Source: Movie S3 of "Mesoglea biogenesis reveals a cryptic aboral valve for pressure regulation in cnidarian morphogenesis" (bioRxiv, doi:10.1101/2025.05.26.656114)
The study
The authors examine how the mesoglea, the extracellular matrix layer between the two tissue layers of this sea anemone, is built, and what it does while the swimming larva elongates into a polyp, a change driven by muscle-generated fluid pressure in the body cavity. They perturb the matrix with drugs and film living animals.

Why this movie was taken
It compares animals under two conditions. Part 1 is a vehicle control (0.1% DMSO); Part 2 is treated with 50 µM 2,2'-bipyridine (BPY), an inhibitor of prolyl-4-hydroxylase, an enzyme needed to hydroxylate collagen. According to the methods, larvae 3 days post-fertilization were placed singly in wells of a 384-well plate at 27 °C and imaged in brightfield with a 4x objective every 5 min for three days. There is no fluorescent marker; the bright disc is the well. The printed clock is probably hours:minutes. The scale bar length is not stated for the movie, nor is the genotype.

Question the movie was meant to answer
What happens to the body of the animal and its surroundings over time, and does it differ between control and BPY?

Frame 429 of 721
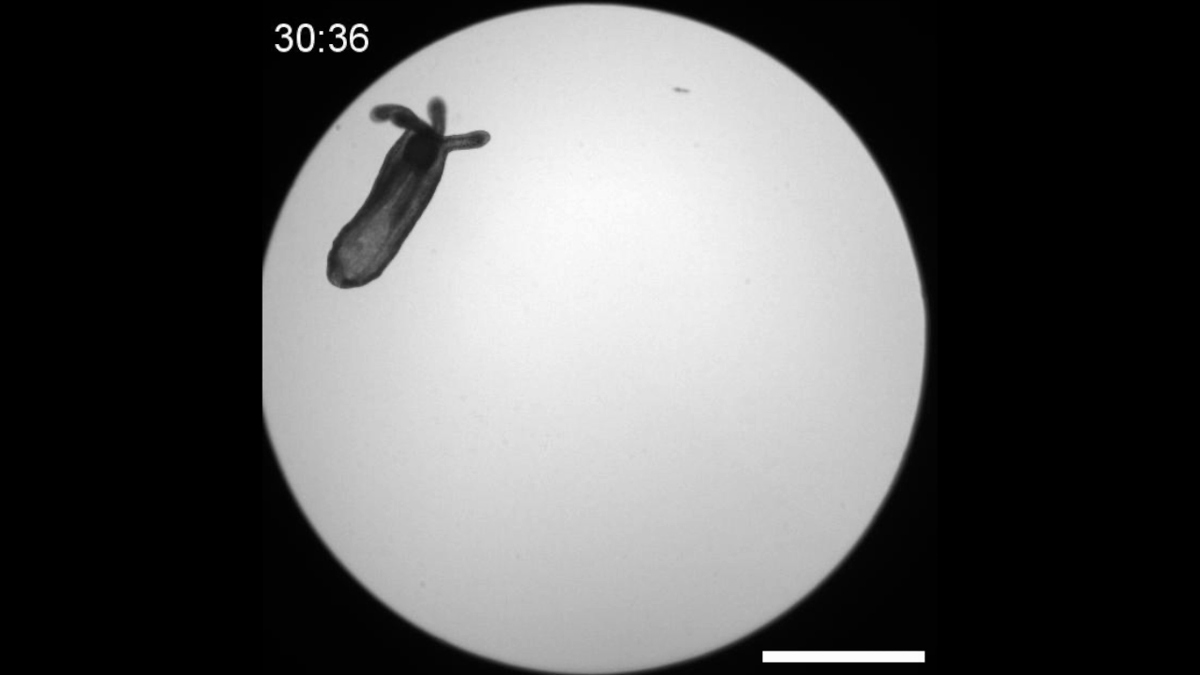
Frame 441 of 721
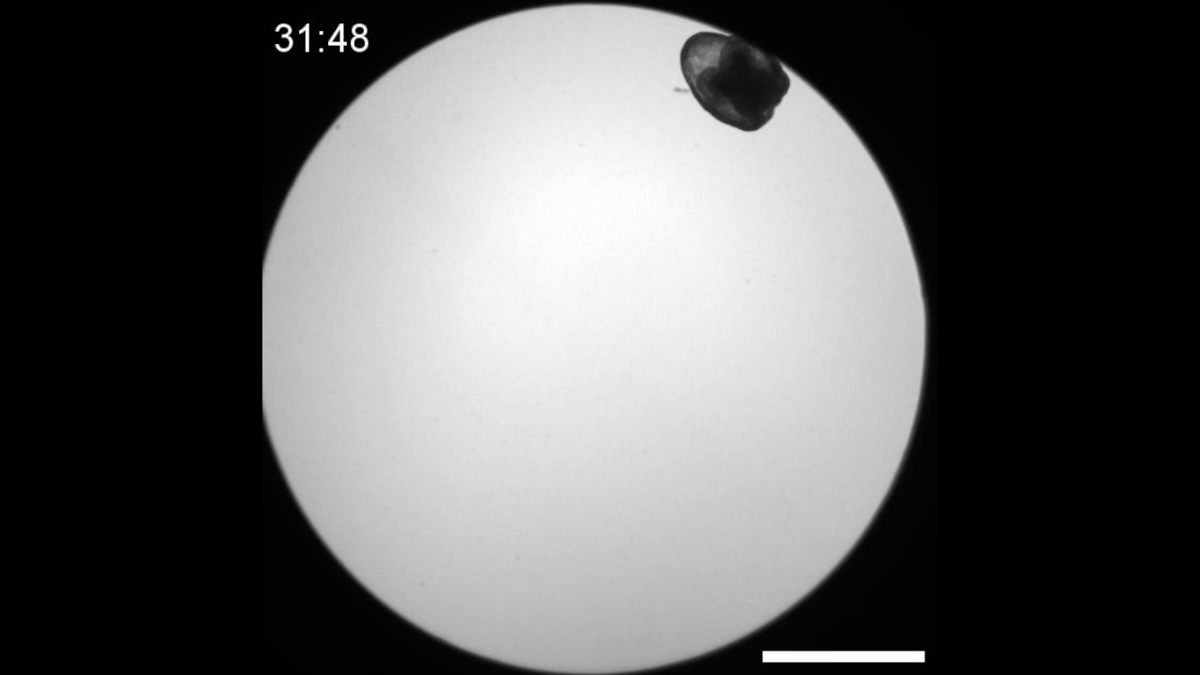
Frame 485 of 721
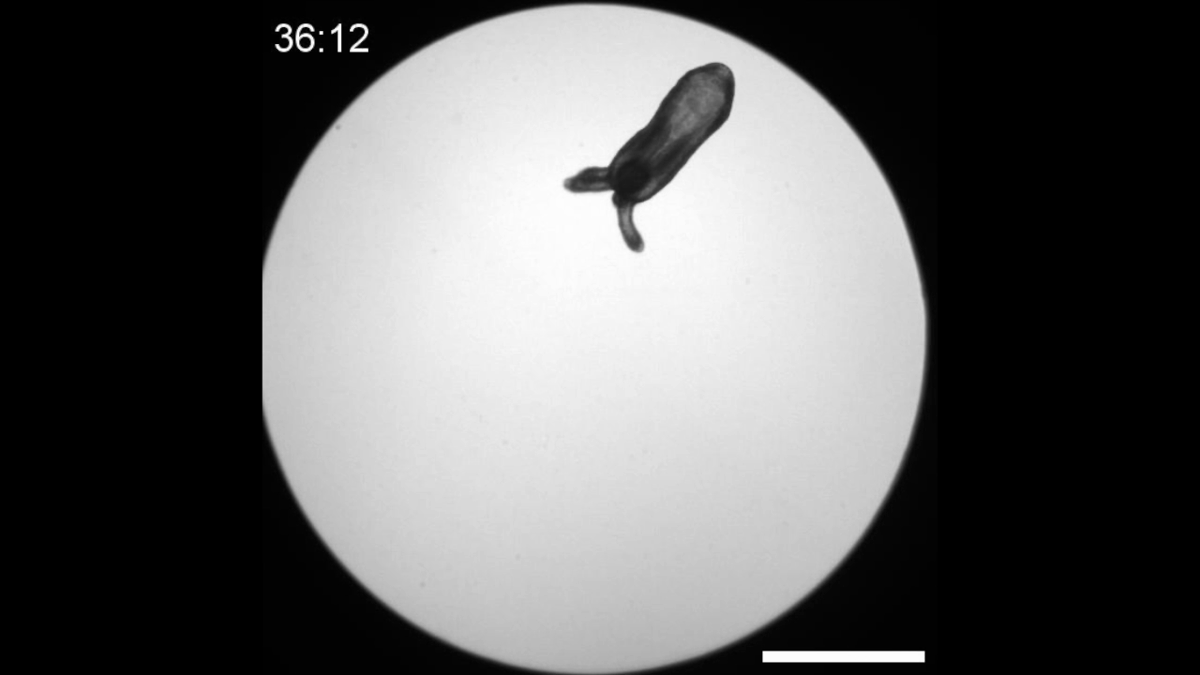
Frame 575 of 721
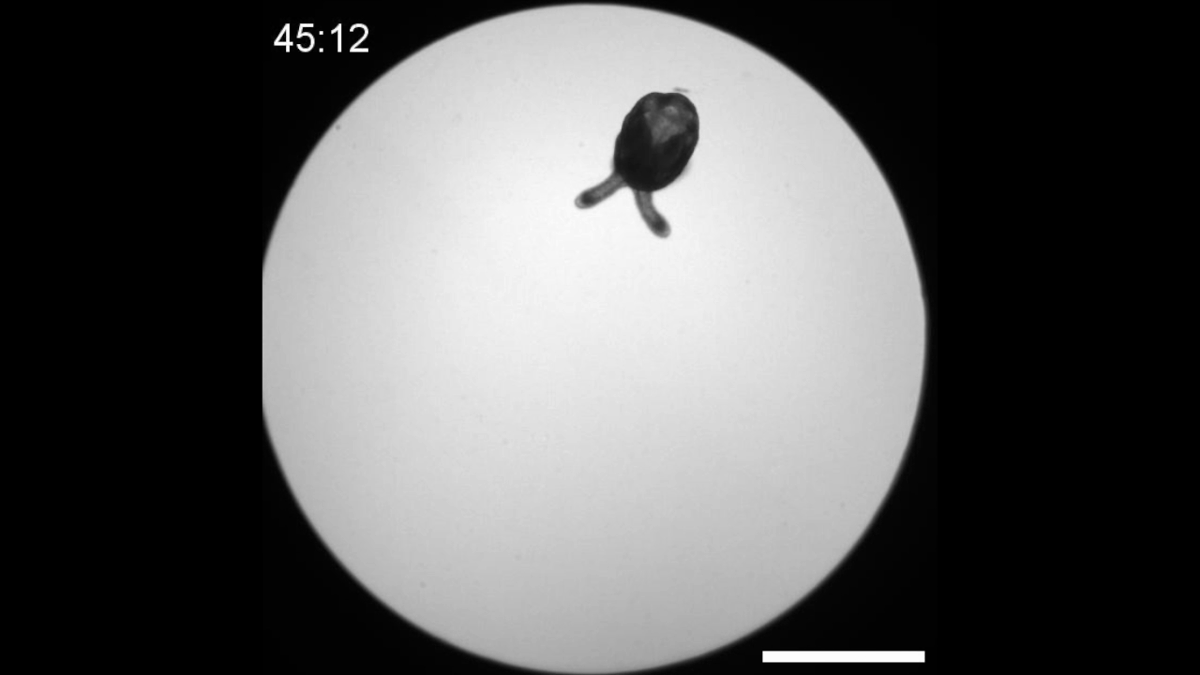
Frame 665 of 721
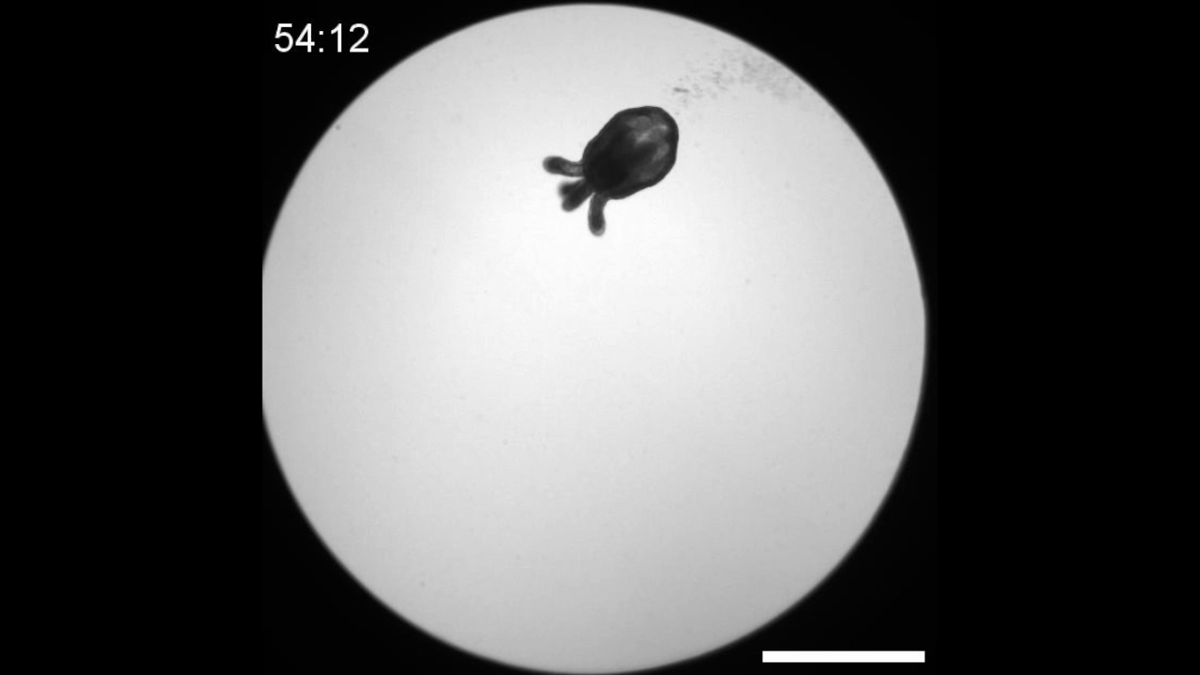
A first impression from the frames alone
Strong squeezes and aboral releases are uncoupled in the treated animal. Whole-body squeezes at 31:48, 46:48 and 58:00 add no visible cloud, whereas the large releases at 48:12 and 52:24 occur with tentacles still out and no squeeze on view. In the control, the one release accompanies a dramatic squeeze. Peak muscle pressure alone therefore may not decide release; the state of the outlet, such as relaxation of a closing muscle, fatigue of a weakened wall or degree of filling, may matter more. A squeeze lasting less than the 12-minute clock step could have been missed.

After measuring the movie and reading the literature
Visible squeezes and foot leaks do not coincide
In one drug-treated sea anemone polyp, none of four snapshots of a body squeeze showed a new cloud at the foot and none of three snapshots of a new cloud showed a squeeze, but one picture every 12 minutes is too slow to tell whether squeezes trigger leaks.

Whether a leak can happen without a squeeze cannot be tested here: the movie has one picture every 12 minutes and no readout of pressure or muscle.

A polyp is a fluid-filled bag that its muscles squeeze. The source paper shows that polyps vent fluid through the foot, and that BPY-treated animals do so early. The first reader noticed that, in the BPY animal of Movie S3, squeezes and clouds do not go together.

As a count, this is right. Four squeezes are seen, at 31:48, 43:36, 46:48 and 58:00, each in one snapshot; 0 of 4 leave a new visible cloud, one of them (31:48) poorly measurable. Debris steps up three times, at 48:12, 52:24 and 57:12; 0 of 3 show a squeeze. The volume index falls by 25, 29 and 10.5% at the three releases, but the third area change is within ordinary variation. Two squeezes are followed by a smaller body, so clear fluid may have escaped. A whole-well map ranks the releases highest, though only just.

A second BPY animal (Movie S2) gives one more squeeze without an obvious cloud. In the control the one release coincides with contraction, and later constrictions add no clear step, although debris there is partly hidden by the foot.

So in this animal a squeeze alone was not enough for visible debris. Even this has a limit: three squeezes came before the first large leak, when the outlet may not have been able to open, and the fourth soon after a release.

The reverse, leaks without squeezes, carries little weight. Four squeezes and three releases in 150 snapshots would fail to coincide 92% of the time by chance, and contractions of about two minutes (an assumption) would mostly be missed. Every squeezed animal is open again one step later. A lobed foot before the 52:24 release hints at muscle action, but similar shapes occur without a leak.

The paper's model already includes a ring that opens, a weakened matrix spot and a pressure threshold, so outlet state is not a new idea. I found no contraction-to-leak timing in the text, main figures or captions read; supplementary figure images were not opened. In Hydra, ruptures form when fibres contract around an inflated cavity, which argues for filling plus contraction.

I favour under-sampled contractions in a filling animal, and give truly separate control about one in six. The 5-minute recordings in the Methods, if kept for these animals, would be a cheap first step; filming at seconds per frame with cavity dye would decide.

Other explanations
1. Release independent of squeezing, set by outlet state (relaxation, wall fatigue): about 15-20%. For: the 0 of 4 and 0 of 3 counts. Against: counts expected by chance; the control release (1 of 1) is seen with contraction; no outlet or muscle readout.
2. Some squeezes do expel fluid, clear or by mouth (about 25% for at least one; overlaps the others). For: area lower after 31:48 and 43:36. Against: area unchanged after 46:48, higher after 58:00.
3. An unseen contraction precedes each release, as in Hydra: about half; part of the best explanation. For: control release; lobed foot (1 of 3, unspecific). Against: nothing direct; untested.
4. Outlet not yet competent at the early squeezes, depleted at the last: compatible with the best explanation and untested.
5. Cloud hidden under the animal: about 5% for 46:48 and 58:00, since released debris persists for hours; higher for 31:48.
6. Illumination or splicing artefact: about 1%. Brightness resets fall at other frames and the empty patch is flat.

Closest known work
PMC13089338 (opened, passages): published form of the source. Same: aboral release, pressure and muscular ring. Left as new: only the squeeze-versus-cloud counts in one animal.
PMC11925399 (opened, passages): regenerating Hydra. Same: repeated ruptures with debris expulsion and volume drop. Differs: ruptures form when large-scale fibre contractions occur in an already inflated body, which supports a contraction trigger plus filling, not uncoupling.
PMC8664257 (search abstract only): periodic inflation/deflation in Hydra.
PMC7452734 (search abstract only): muscle calcium imaging of Hydra contraction bursts.
The 2022 Nematostella muscular hydraulics paper was searched for but not found in the open collection.

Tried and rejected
First segmentation used a background containing the animal and failed; replaced. First control script returned nothing; rerun. S2 speck counts are dominated by fixed texture and occlusion. Rejected: undecoded frames as the reason for missed squeezes; flicker as the source of the specks; foot lobing as a reliable sign of coming release (not specific). The whole-well speck map is only weakly selective. Six literature searches found no squeeze-to-leak timing in Nematostella. Corrected from my first version: number of searches, S2 'no sharp volume drop', deflation at all three releases, and refilling before all releases.

